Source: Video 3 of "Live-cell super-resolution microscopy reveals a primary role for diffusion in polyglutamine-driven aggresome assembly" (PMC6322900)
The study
The authors use fast super-resolution structured illumination microscopy (SIM), particle tracking and modelling to study how aggregates of a huntingtin exon 1 fragment with 72 glutamines (HDQ72) behave and assemble in human HEK cells with tetracycline-inducible expression.

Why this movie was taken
It is part of the live description of aggregate behaviour, here in a close-up of an aggresome (a large perinuclear aggregate) if the match is right. Green is fluorescently tagged HDQ72 (EGFP or dye-labelled SNAP-tag; which one is not stated for this movie). Single panel, no other marker, no drug treatment mentioned. SIM resolution is about 90 nm. 120 frames; the caption for Video 3 gives 2 Hz (0.5 s per frame), but no clock is printed. A white scale bar is present without a printed length; the related figure panel uses 1 µm, so its value here is unsure.

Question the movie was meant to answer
Do the pieces of aggregated material change position, shape or contacts over time, and if so, how and where?

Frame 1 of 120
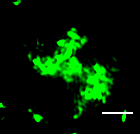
The HDQ72 protein in this HEK cell has already condensed into a large, irregular cluster, probably the perinuclear aggresome, though no nuclear or cytoskeletal marker confirms that. In huntingtin exon 1, an expanded polyglutamine tract lets misfolded chains stack into β-sheet-rich, often fibrillar aggregates. In the classical aggresome model, dynein carries small aggregates along microtubules to the centrosome, where they collect for containment and autophagic clearance. Diffusion and collision could also build such a deposit, and the movie asks whether its pieces move, deform or make and break contacts within seconds.

Here HDQ72 forms two dense masses, joined by fainter, mesh-like material and edged with short knobs and gaps. This looks more like many small aggregates packed loosely together than one smooth, liquid-like droplet. A curved strand trails from one mass, and several compact particles lie apart in the surrounding cytoplasm, perhaps not yet incorporated, or joined to the cluster outside this optical section. The brightest regions are saturated, so boundaries between pieces inside them are hidden, and the faint mesh could partly be out-of-focus protein or a reconstruction artefact. A single frame cannot show whether these contacts are rigid bonds or passing touches.

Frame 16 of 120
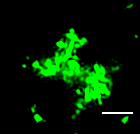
Over this interval, about 7.5 s if the 2 Hz rate applies, the HDQ72 deposit keeps its framework while its pieces shift locally. Both dense masses and the trailing strand stay in place, so enough contacts hold to preserve the layout. Between the upper arm and the central lump, a narrow slit widens after about 3.5 s and a small piece stands out, merges back and stands out again within a frame or two each time, so its contact is made and lost repeatedly. Beside the lower mass, a compact piece glimpsed near the start emerges at about the same time and then stays distinct to the end. This fits stiff aggregates held by sparse, flexible contacts and jostled by thermal or cytoskeletal forces, although movement through the optical section could also reveal or hide pieces.

Outside the cluster, small aggregates are more mobile. Some come and go, probably by diffusing through the section, while the one near the scale bar turns from upright to sideways to oblique with little net travel, suggesting local confinement or a tether. No outside particle is clearly captured, and there is no sustained run toward the cluster of the kind dynein transport would predict.

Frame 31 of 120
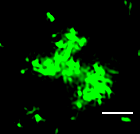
The HDQ72 deposit still holds its overall layout, while contacts at its edges and gaps keep rearranging. The small piece between the upper arm and central lump joins the lump, separates again and is no longer distinct by the end, leaving two short prongs. On the lower mass, rounded pieces separate at its margin and then blend back in, and the left lobe opens a pore that narrows to a slit. These reversals suggest weak, flexible links between stiff subunits, though tilting out of the section could mimic them. The trailing strand's outer beads fade to one isolated spot, by detachment or tilt.

A newly visible aggregate above the upper arm keeps reorienting without approaching the cluster, so it is probably confined or tethered by crowded cytoplasm or cytoskeleton. At lower left, one aggregate barely moves while neighbours come and go, suggesting local differences in anchorage. Capture and directed transport remain unseen.

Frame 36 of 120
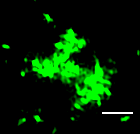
The HDQ72 deposit keeps its framework over about 2.5 s at 2 Hz, but the lower mass sends out a thin, tapering process from its formerly blunt upper tip. The process appears within a frame or two, is longest about midway and persists, swaying slightly, while its base stays attached. Fibril growth is unlikely to be this fast; more probably a slender aggregate or fibril bundle already anchored there swung into the optical section. A tapered, flexible spike also argues against a liquid surface, which would round up.

On the central lump, a small piece again stands off the margin, lies as an oblique rod, then merges back, supporting loose, reversible links.

Outside, a small aggregate comes up against the upper arm, then separates and nearly fades from the section. If it is one particle throughout, this encounter failed to produce capture, suggesting contact alone does not always bind.

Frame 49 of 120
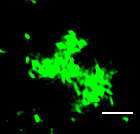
The HDQ72 deposit may be gaining a peripheral piece while its framework holds. Beside the left lobe, a small outlying aggregate turns into a rod and is lost against the margin; a slender rod then lies along that margin and stays for about the last 3 s at 2 Hz, changing tilt. This is the best candidate yet for docking, but the break in tracking and the narrow gap leave identity and bonding unproven.

The bead between upper arm and central lump reappears, briefly encloses a pore, then partly merges, so it probably pivots on a lasting link. A rod along the lower mass's inner edge also stands clear, consistent with stiff units on flexible joints. The tapered spike persists.

The aggregate above the upper arm, if one particle, lingers and then shifts in steps by nearly a scale-bar length past the arm, so my earlier tethering idea holds at most temporarily. Its irregular path, without a sustained run inward, fits crowded diffusion better than dynein transport.

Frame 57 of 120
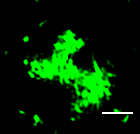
The HDQ72 deposit keeps its framework over about 4 s at 2 Hz, but a rod appears to leave its edge. At the lower mass's outer edge, a slender rod lying off a prong moves outward over the first 1 to 2 s in steps shorter than its own length, turns sideways and ends about a third of a scale-bar length away, where it lingers. So continuous a path suggests one particle drifting free or paying out on a hidden tether. It stood at the edge only briefly and the scale bar later hides part of it, so it may be a shed piece or a passing visitor.

Beside the left lobe, the lower rod repeatedly gains and loses a bridge to the margin without drifting off, and the piece above it rounds up in place. This strengthens the case for docking, or at least tethering, by loose links. The bead below the upper arm encloses a pore, then opens it, again hinging on a lasting contact. A thin strand briefly touches the upper arm's tip and is gone within a frame, a contact without visible capture.

At upper left, an outlying aggregate stretches into a hook, then shortens to a round spot, suggesting a bendable or jointed fibrillar aggregate turning end-on.

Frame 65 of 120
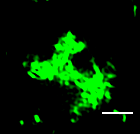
The HDQ72 deposit again keeps its framework over about 4 s at 2 Hz, but the junction between its two masses rearranges. A rod hanging from this junction disappears within about a second as the gap beside it closes; later a gap reopens on the central-lump side, leaving an oblique wedge on the lower mass. The rod may have folded against that mass and shifted its contact, although one rod tilting out while another tilts in would look the same.

The tapered spike narrows near its tip, shortens abruptly, then regains a bent, slightly forked end over a fixed base. So fast a recovery fits a flexible or jointed tip swinging through the section, rather than fibril breakage and regrowth.

Beside the left lobe, the lower rod stays joined at one end across a slit, strengthening the case for tethering; the round piece above dims.

Outside, one aggregate leaves the section while another enters at upper right and lingers. The one below the scale bar turns upright with little travel. None visibly heads for the deposit.

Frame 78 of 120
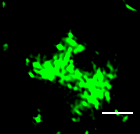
The HDQ72 deposit's upper arm resolves again into the building blocks it showed at the start, while the overall framework holds over about 6.5 s at 2 Hz. From about midway, the arm's continuous mass gives way to an apical bead, an oblique rod, a compact piece on each side and a straight stem, nearly the same arrangement as in the opening frames. This supports a packing of stiff, probably fibrillar aggregates that kept their places while the arm looked fused. Because the arm had brightened before it dimmed, slight tilt or focus change that lowers saturation is likelier than true disassembly or steady bleaching.

The tapered spike dims to a faint strand, and its visible join to the lower mass weakens, so its anchorage is now uncertain. The left lobe's lower rod stays beside the margin with only a thin bridge, consistent with tethering.

Outside, an elongated aggregate at upper right appears as two segments meeting at a bend, then as one curved rod, fitting jointed or flexible fibrils. The larger lower-left aggregate stays put, while its small neighbour disappears. No capture is visible.

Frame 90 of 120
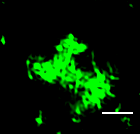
The HDQ72 deposit swings its slender parts over about 6 s at 2 Hz while its core holds. The lower mass's spike nearly vanishes, then within about 2 s reappears longer than before as a thin, beaded strand, joined to the mass at its usual base. This restores confidence in its anchorage and fits a flexible fibrillar chain sweeping through the section; growth this fast is unlikely, although capture of a passing strand is possible.

At the junction, a rod hangs down again and persists, as one did earlier, consistent with a hinged unit. The upper arm's pieces largely blend together again as the arm brightens, as expected if tilt or focus change had made them stand apart.

Beside the left lobe, the lower rod loses its bridge to the margin but links to the piece above, so contacts may be exchanged without release.

Outside, the lower-left aggregate stays put but gains a tail, while the upper-right one shrinks to a spot, probably by tilting or leaving the section. None is visibly captured by the deposit.

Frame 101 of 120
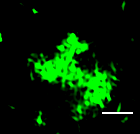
The HDQ72 deposit keeps its framework over about 5.5 s at 2 Hz, while its slender parts again change contacts. At the junction, the hanging rod disappears within about 2 s and a broad bridge to the lower mass forms; smaller gaps then reopen. This repeats the earlier sequence, favouring a hinged piece that folds in and out, although tilt still fits.

The lower mass's spike develops gaps and finally shortens, leaving an isolated bead beyond it. The bead's links probably left the section, but breakage is possible. An outer-edge prong swings downward around its base, as an anchored stiff rod would.

Beside the left lobe, the upper piece joins the margin while the lower rod loses its visible links yet stays nearby, so any tether is out of view.

Outside, the lower-left aggregate gains a foot that later looks like a separate bead, and the rod at the scale bar turns upright nearly in place, consistent with confined rotation. Capture remains unseen.

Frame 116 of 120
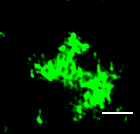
The HDQ72 deposit keeps its framework over about 7.5 s at 2 Hz, and its spike shows a lasting connection. The bead left beyond the tip stays there, swaying slightly, while a thin strand to the spike reappears, bends and thins again; by the end the spike's base is also thicker. My earlier suggestion of breakage now looks unlikely: the bead is probably held by a flexible fibrillar link too thin or too tilted to see continuously.

Beside the left lobe, the upper piece loses its join to the margin and ends as separate spots, while the lower rod stays alongside without a clear bridge, so both are probably tethered out of view. On the lower mass, a rounded inner piece opens a gap above while remaining joined below, as a hinged unit would.

Outside, aggregates at upper left and upper right leave the section. The two rods near the scale bar reorient with little travel, one from upright to oblique and the other the reverse, fitting confined rotation. No capture or inward run is visible.

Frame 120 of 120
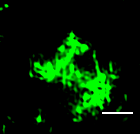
The HDQ72 deposit ends the movie with its framework intact and its spike joined to the distal bead. Over about 2 s at 2 Hz, the bead first stands apart, then lengthens toward the spike, and finally lies within one thin strand that continues beyond it. This strengthens the case for a flexible fibrillar link that tilts in and out of the section, although re-contact after a break is not excluded.

Below the central lump, a slender rod comes into view and stays. On the lower mass, the rounded inner piece broadens its contact with its neighbours while a pore remains above it. Beside the left lobe, the lower rod regains a faint bridge at its foot, supporting a persistent tether.

Outside, aggregates appear at upper left and right, while the larger lower-left one stays put. The deposit therefore behaves as a stable network of stiff, probably fibrillar pieces with flexible edges; across the movie, neither definite capture nor directed delivery was seen.

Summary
HDQ72 with its long polyglutamine tract misfolds into β-sheet-rich aggregates, which in the classical model gather into an aggresome. Here the deposit, probably an aggresome, behaves as a stable network of stiff, probably fibrillar pieces with flexible edges, while small aggregates move in the surrounding cytoplasm. At 2 Hz the movie covers about 60 s. The two masses and the arm drift slightly but keep their layout to about a tenth of a scale-bar length. The arm looks fused in mid-movie, then shows much the same pieces as at the start. By about 17 s a tapering spike extends from the lower mass; it bends, almost vanishes, and returns as a beaded strand by 45 s, and at 60 s it is continuous with its distal bead. At the junction of the masses, a rod hangs free and then seems to fold in, at about 30 s and again near 47 s. A rod beside the left lobe, a possible docking at about 20 s, gains and loses bridges but stays. At about 24 s a rod moves off the lower mass's outer edge and lingers nearby, a possible shedding. The trailing strand's outermost bead stays visible throughout while the link to it fades and partly returns, so tilting out of the section is likelier than detachment. Outside, aggregates turn, appear and disappear without visible inward transport.

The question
Yes, in part. Pieces change position, apparent shape and contacts, mainly at the deposit's edges, its internal gaps and the junction, while the framework persists (compare frames 1, 65 and 120). The spike shows bending (36, 65, 90, 120), the left-lobe rod shows changing contacts (65, 90, 120), and the outer-edge rod shows a stepwise departure (48 to 53). Outside aggregates reorient, such as the one near the scale bar (1, 36, 65), while the lower-left one stays put. The movie does not settle how: one thin optical section cannot separate true bond breakage from tilt, and saturation hides internal boundaries. Thermal jostling on flexible links is the likeliest mechanism. Definite capture, growth or dynein-like delivery was not seen.

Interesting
1. Satellite pieces beside the left lobe and the lower mass's outer edge stay close without continuous bridges. The upper left-lobe piece is near its place from about 7 s, and the rod that left the outer edge at about 24 s goes no farther than about a third of a scale-bar length. They may be held by thin fibrils or by a surrounding cage, such as the vimentin that encloses some aggresomes (PMC2576168). Persistence is fairly sure, though identity is less so; the tether is a guess. Fast volumetric SIM, correlative cryo-electron tomography and vimentin labelling would test it.

2. The spike sways over a fixed base and keeps its distal bead, so it may be a flexible or jointed fibril chain; in another cell type, huntingtin exon 1 fibrils up to 1.5 µm long lie near inclusions (PMC4785097). Flexibility is likely, but growth or re-contact is not excluded. Photoconverting the spike and imaging it in 3D would separate swinging from new protein; its fluctuations could give a stiffness estimate.

3. The lower-left aggregate barely moves for a minute while neighbours come and go. It may be bound to cytoskeleton or membrane. Its immobility is clear, but not the anchor. Tracking it with microtubule, vimentin and ER markers, before and after nocodazole, would test this.

